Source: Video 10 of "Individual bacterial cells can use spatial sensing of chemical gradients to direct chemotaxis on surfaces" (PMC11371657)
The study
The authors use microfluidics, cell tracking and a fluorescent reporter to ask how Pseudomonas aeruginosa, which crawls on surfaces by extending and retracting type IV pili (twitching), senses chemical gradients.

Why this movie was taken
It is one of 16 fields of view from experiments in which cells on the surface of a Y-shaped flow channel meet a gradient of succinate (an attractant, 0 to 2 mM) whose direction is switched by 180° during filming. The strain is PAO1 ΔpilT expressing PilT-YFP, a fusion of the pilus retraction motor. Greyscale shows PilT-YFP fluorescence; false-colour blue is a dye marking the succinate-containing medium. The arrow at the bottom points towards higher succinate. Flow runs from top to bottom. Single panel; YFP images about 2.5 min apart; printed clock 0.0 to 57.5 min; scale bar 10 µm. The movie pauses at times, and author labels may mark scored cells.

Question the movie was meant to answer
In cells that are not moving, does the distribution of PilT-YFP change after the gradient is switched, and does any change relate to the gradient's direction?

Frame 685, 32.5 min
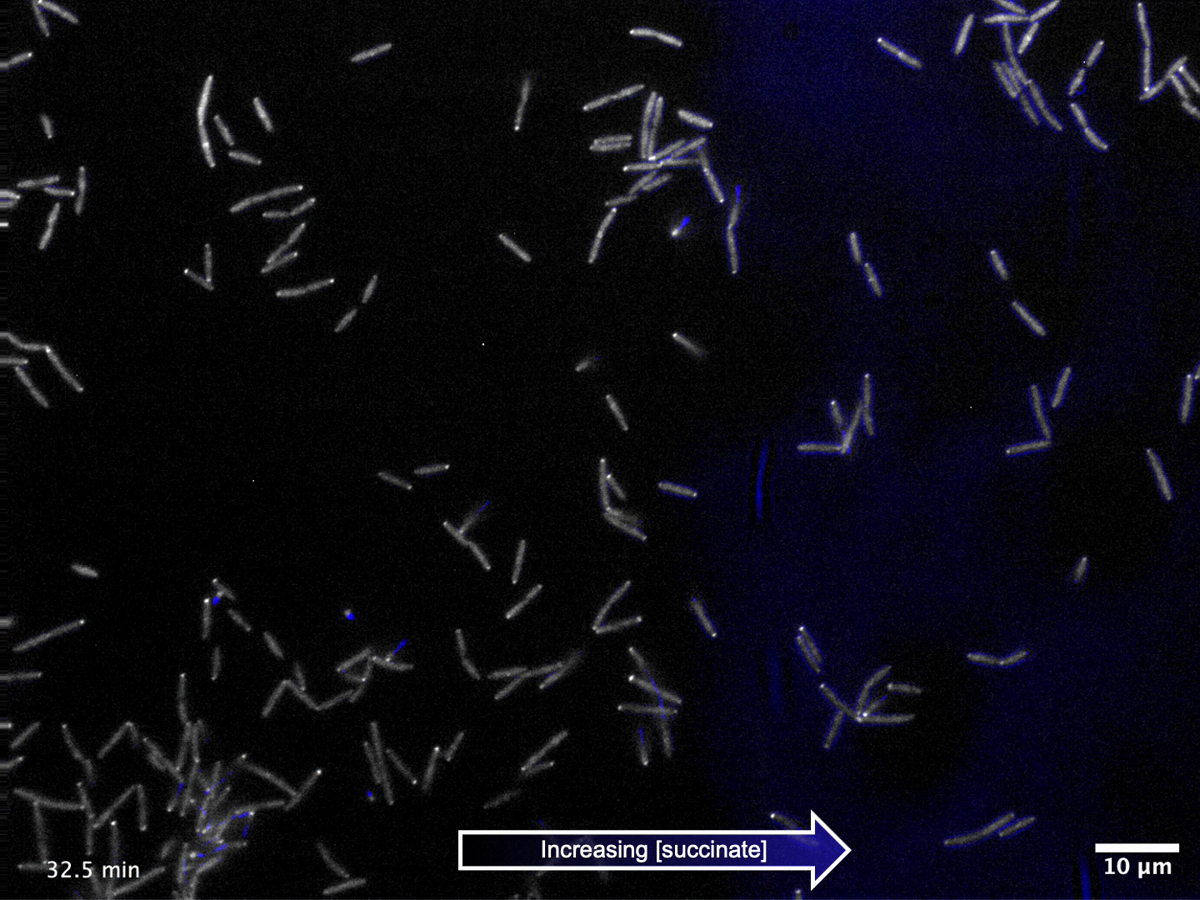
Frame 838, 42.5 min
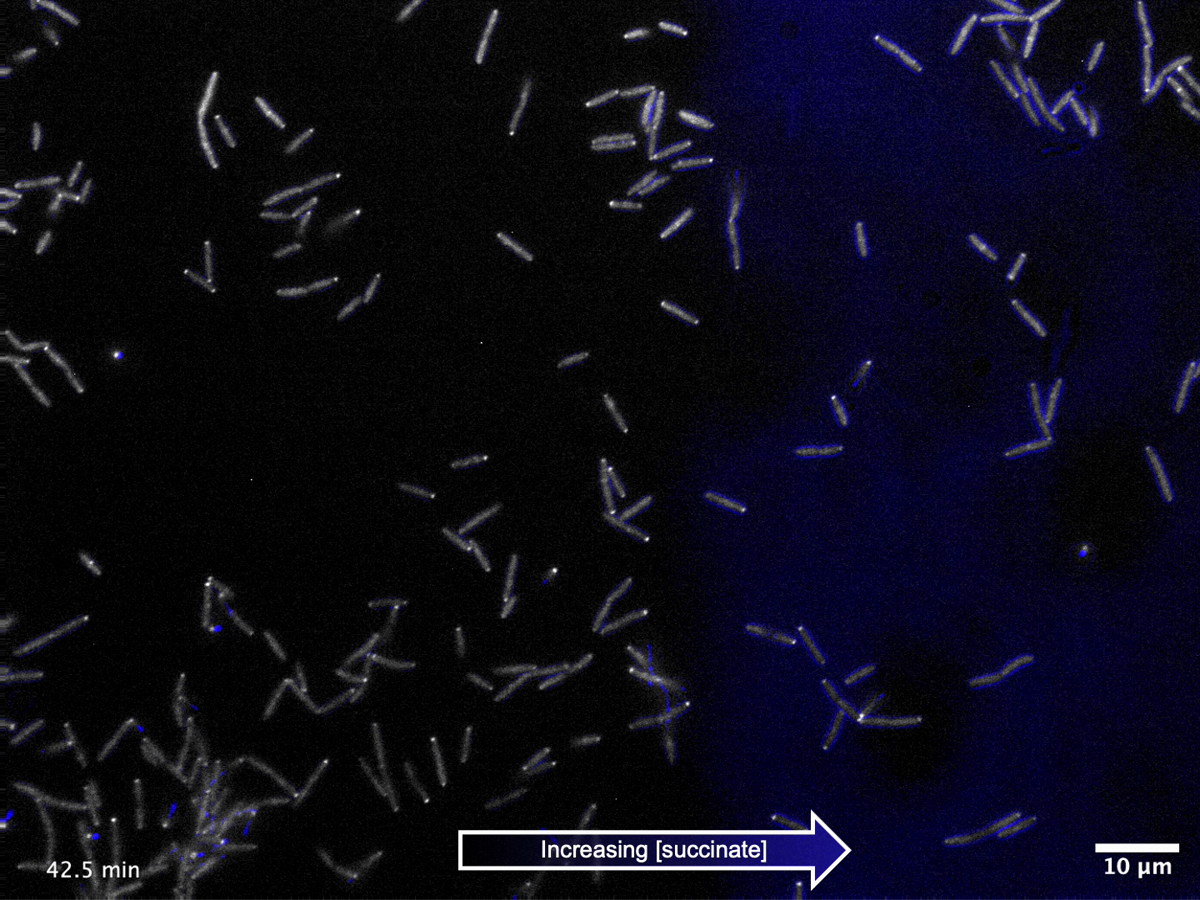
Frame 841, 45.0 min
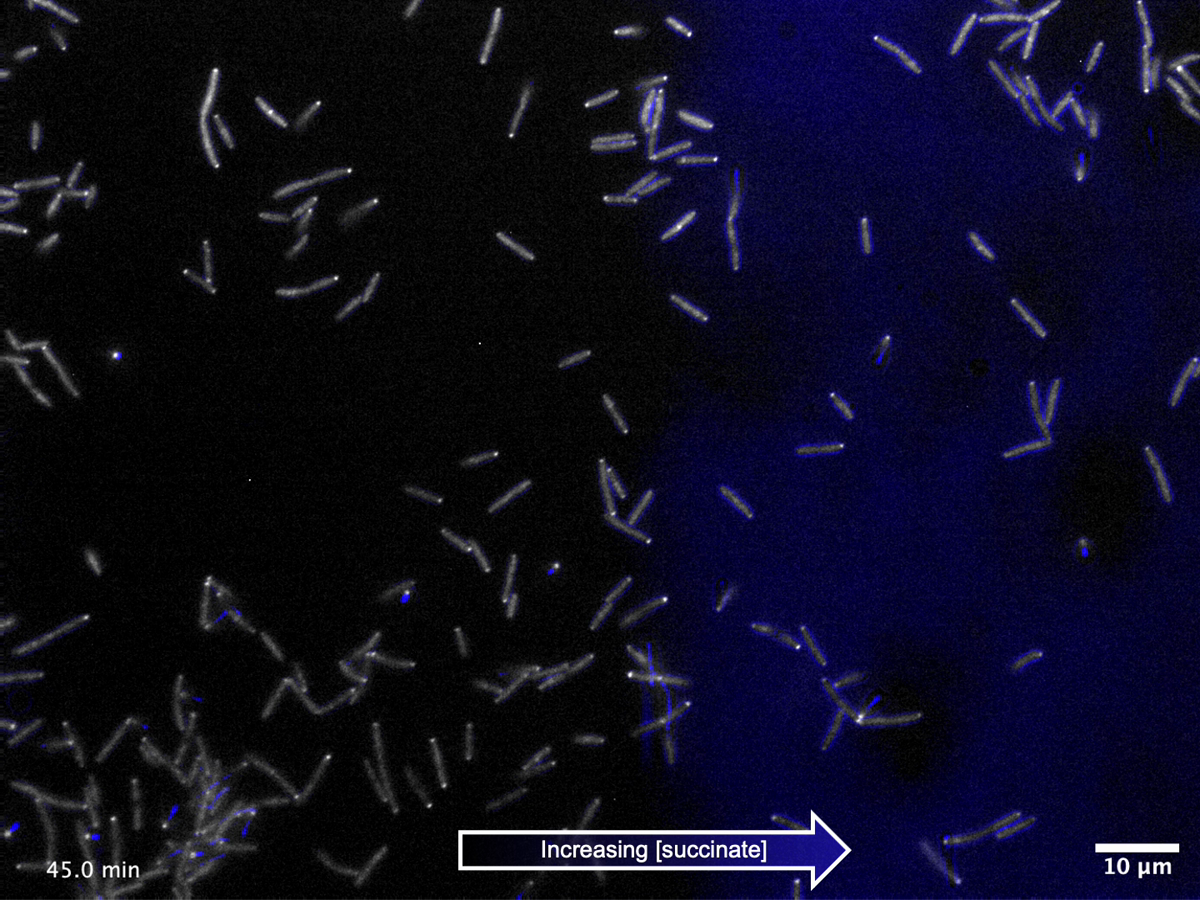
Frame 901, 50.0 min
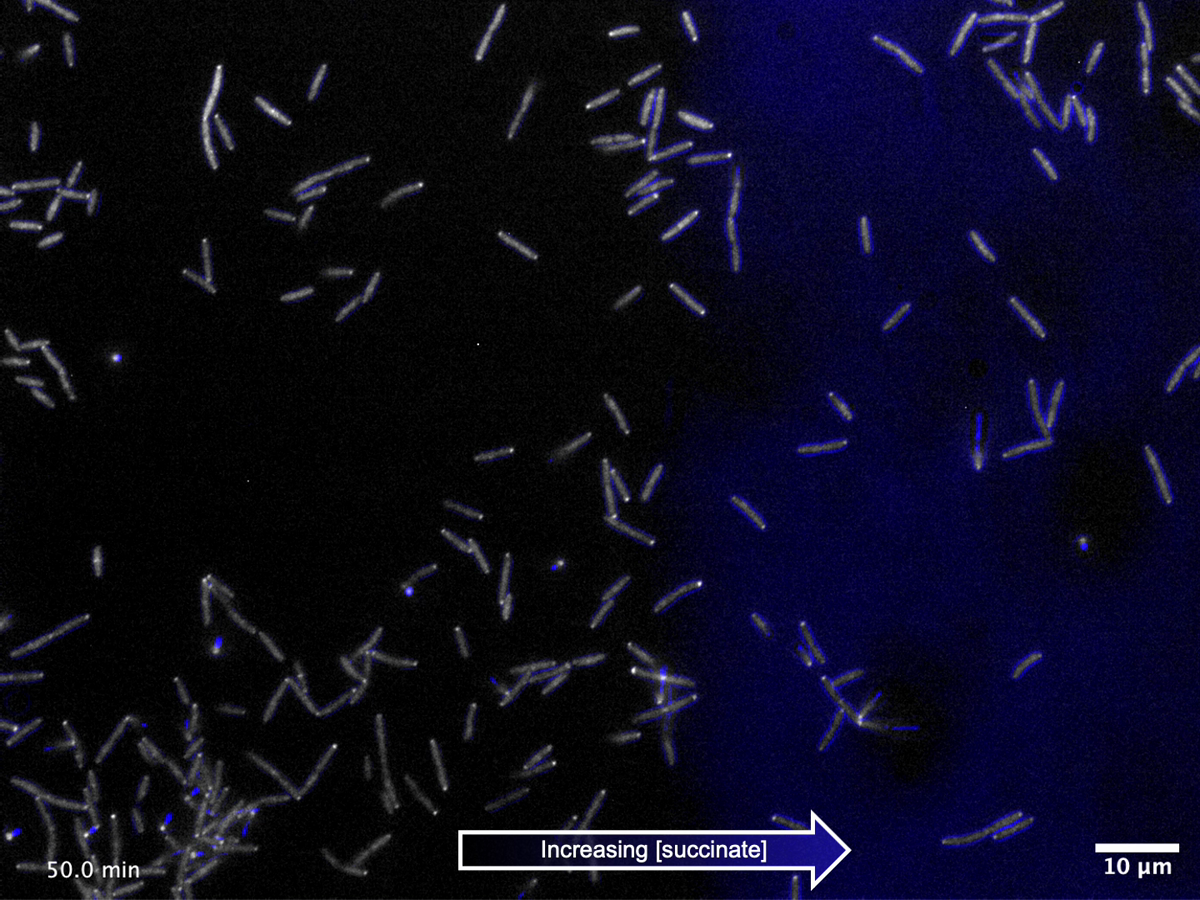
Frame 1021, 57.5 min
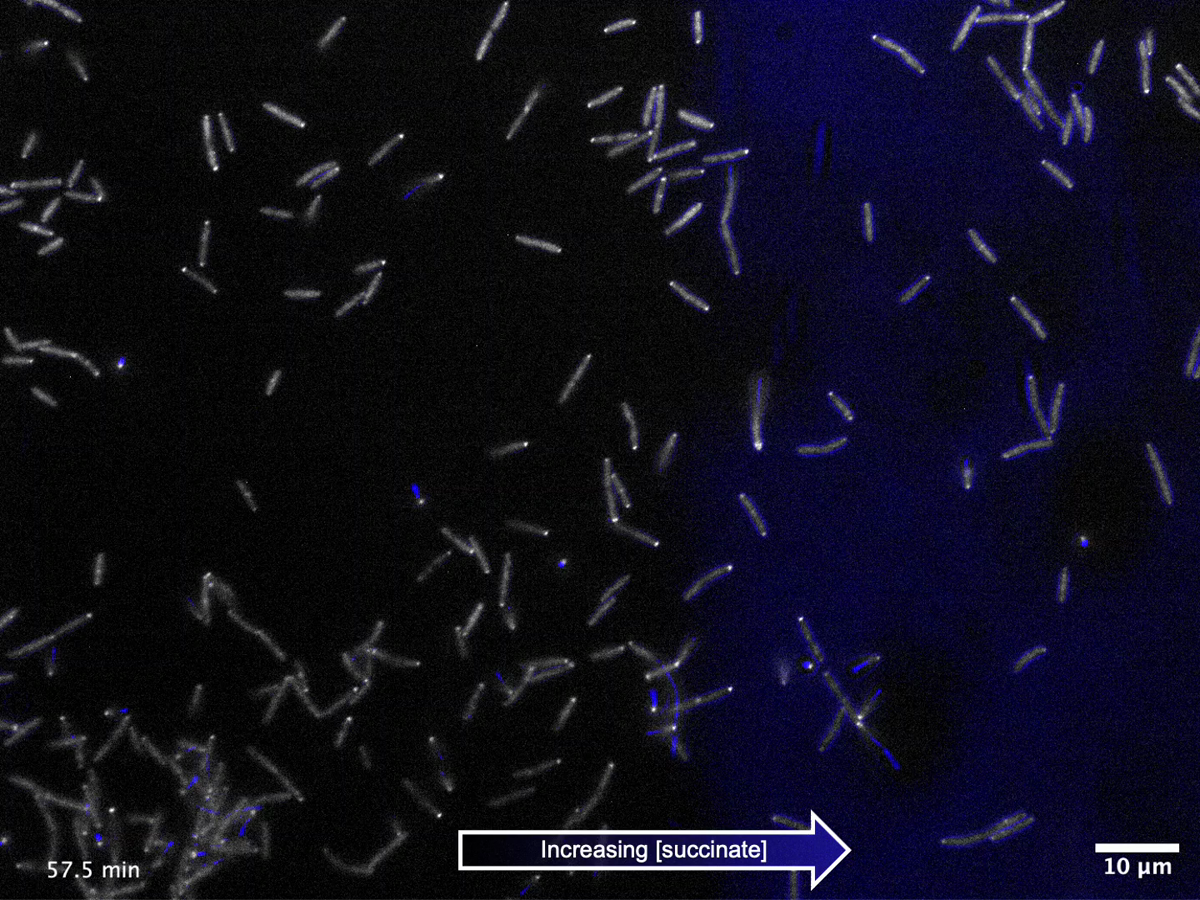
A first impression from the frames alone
Cells with opposite concentration histories build PilT toward the same new gradient direction. Seen: after the reversal these cells barely move, yet PilT-YFP builds at the pole facing the new succinate stream. The dye shows that some had lost succinate and others had gained it. In my sample 7 of 17 shifted toward the new succinate side and none clearly away; before the switch shifts went both ways. Inference: a rule based only on the sign of concentration change over time would not give the same direction in both groups, so the cells more likely compare their two ends over a few micrometres. Limits: the sample is small, polar intensity fluctuates before the switch, and the authors chose the marked cells.

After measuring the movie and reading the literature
Still bacteria re-aim pilus motor towards reversed attractant
After an attractant gradient was flipped, bacteria that were not travelling tended to shift their pilus-retraction motor towards the end facing the new source; the source paper reports this for cells that gained and cells that lost attractant, and it is that paper's main result.

First, what went against the finding. My label-blind measurement did not confirm the shift in cells that lost succinate. It was not significant in any setting and vanished in looser ones (8 of 22 positive in one). In this movie no such cell lying along the gradient could be scored. The claim that both histories give the same direction therefore rests on the authors' counts, not mine.

The question matters because a still cell cannot learn which way a gradient points from a rise or fall alone. If cells on both sides of a flipped two-stream gradient move the pilus motor PilT toward the new source, they are probably comparing their two ends.

The named cells are uneven. One of six, the unmarked rod, is clear: its asymmetry goes from -0.29 to -0.11 before the switch to +0.09 to +0.34 after 45 min, though it also fluctuated earlier. Cells 4 and 9 are weak but correct. Cell 7 is confused by neighbours, cell 12 mostly loses its old focus and then moves, and cell 1 rotates and lifts without a clear gain.

Across five movies, ignoring author labels, 20 of 30 stationary cells lying along the gradient shifted toward the new high side (+0.039+-0.014, p=0.012). Cells lying across it did not (16 of 39; along versus across p=0.005), nor did sham switches. Cells that gained succinate shifted clearly (11 of 16, p=0.025), and this held in 17 of 18 settings. Only one of the four other movies was significant alone.

The paper already contains the finding as its central result: 148 of 171 repolarizations in stationary cells were correct, with the opposite-history argument drawn in Fig. 4. Extended Data Fig. 8 plots the split the first reader requested: 39 of 51 correct when succinate rose and 100 of 110 when it fell. Fig. 5 shows single cells of both kinds. Scoring was manual; the scorers were blind to each other, with no mention of gradient direction. Uniform temporal changes left reversal rates unchanged (Fig. 2, Extended Data Fig. 6), but I saw no uniform-step test of PilT-YFP polarity.

So the directional bias is seen; spatial sensing is inferred and, given the authors' counts, well supported. The receptor mechanism is untested here. A 2025 review already repeats the conclusion. Nothing of the finding is new.

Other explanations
1. Temporal sensing only, about 5%. For: events are commoner after a fall (110 of 161), and my bias is clear only in rising cells. Against: a change in level alone gives a still cell no direction; authors' 39/12 and 100/10. Uniform temporal changes left reversal rates unchanged (Fig. 2d; Extended Data Fig. 6, three replicates each way), but that readout is reversals of moving cells, not PilT-YFP in still cells.
2. Scoring or selection bias, about 6%. For: manual scoring, not stated blind to direction; 3 of 6 named cells are unconvincing. Against: label-blind bias with null shams.
3. Small movement, rotation or tilt, about 3%. For: cells 1 and 12 move. Against: my traces allow 5 px (~0.6 µm) along the gradient; the rod stays in place.
4. Dye or optical artefact, about 1%. Against: dye marks succinate-free medium in Videos 1-9, where author marks still favour succinate (15/2 in Videos 1 and 5). My own test there found no significant shift (2-12 cells, all p>0.05), so it is not independently excluded.

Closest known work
PMC11371657 (source, opened): same cells, same opposite-history split, same conclusion. Nothing of the finding is left as new.
PMC12632253 (opened in passages; 2025 review): already cites this result as support for spatial sensing in twitching.
PMC9090330 (opened in passages): type IV pilus polarity follows light direction in a cyanobacterium; different stimulus and organism.
PMC10519157 (abstract only): Pil-Chp polarizes pili during mechanotaxis; mechanical stimulus.
PMC9734745 (abstract only): twitching toward antibiotics in stable gradients.

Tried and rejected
First segmentation with centroid linking: few cells, no overall shift over all orientations (n=67, p=0.55), aligned shift +0.043 (n=35, p=0.013); replaced by patch tracing. A settings sweep removed my earlier claim that both history groups agree: 'fell' is not significant in any setting. One script gave no output. Hand coordinates for the rod in a check were ~9 px off; those values are discarded and re-measured in a check. Drift, bleed-through and the 47.5 min brightness jump do not explain the shift. Cannot be run here: no-switch control, uniform-step polarity test.

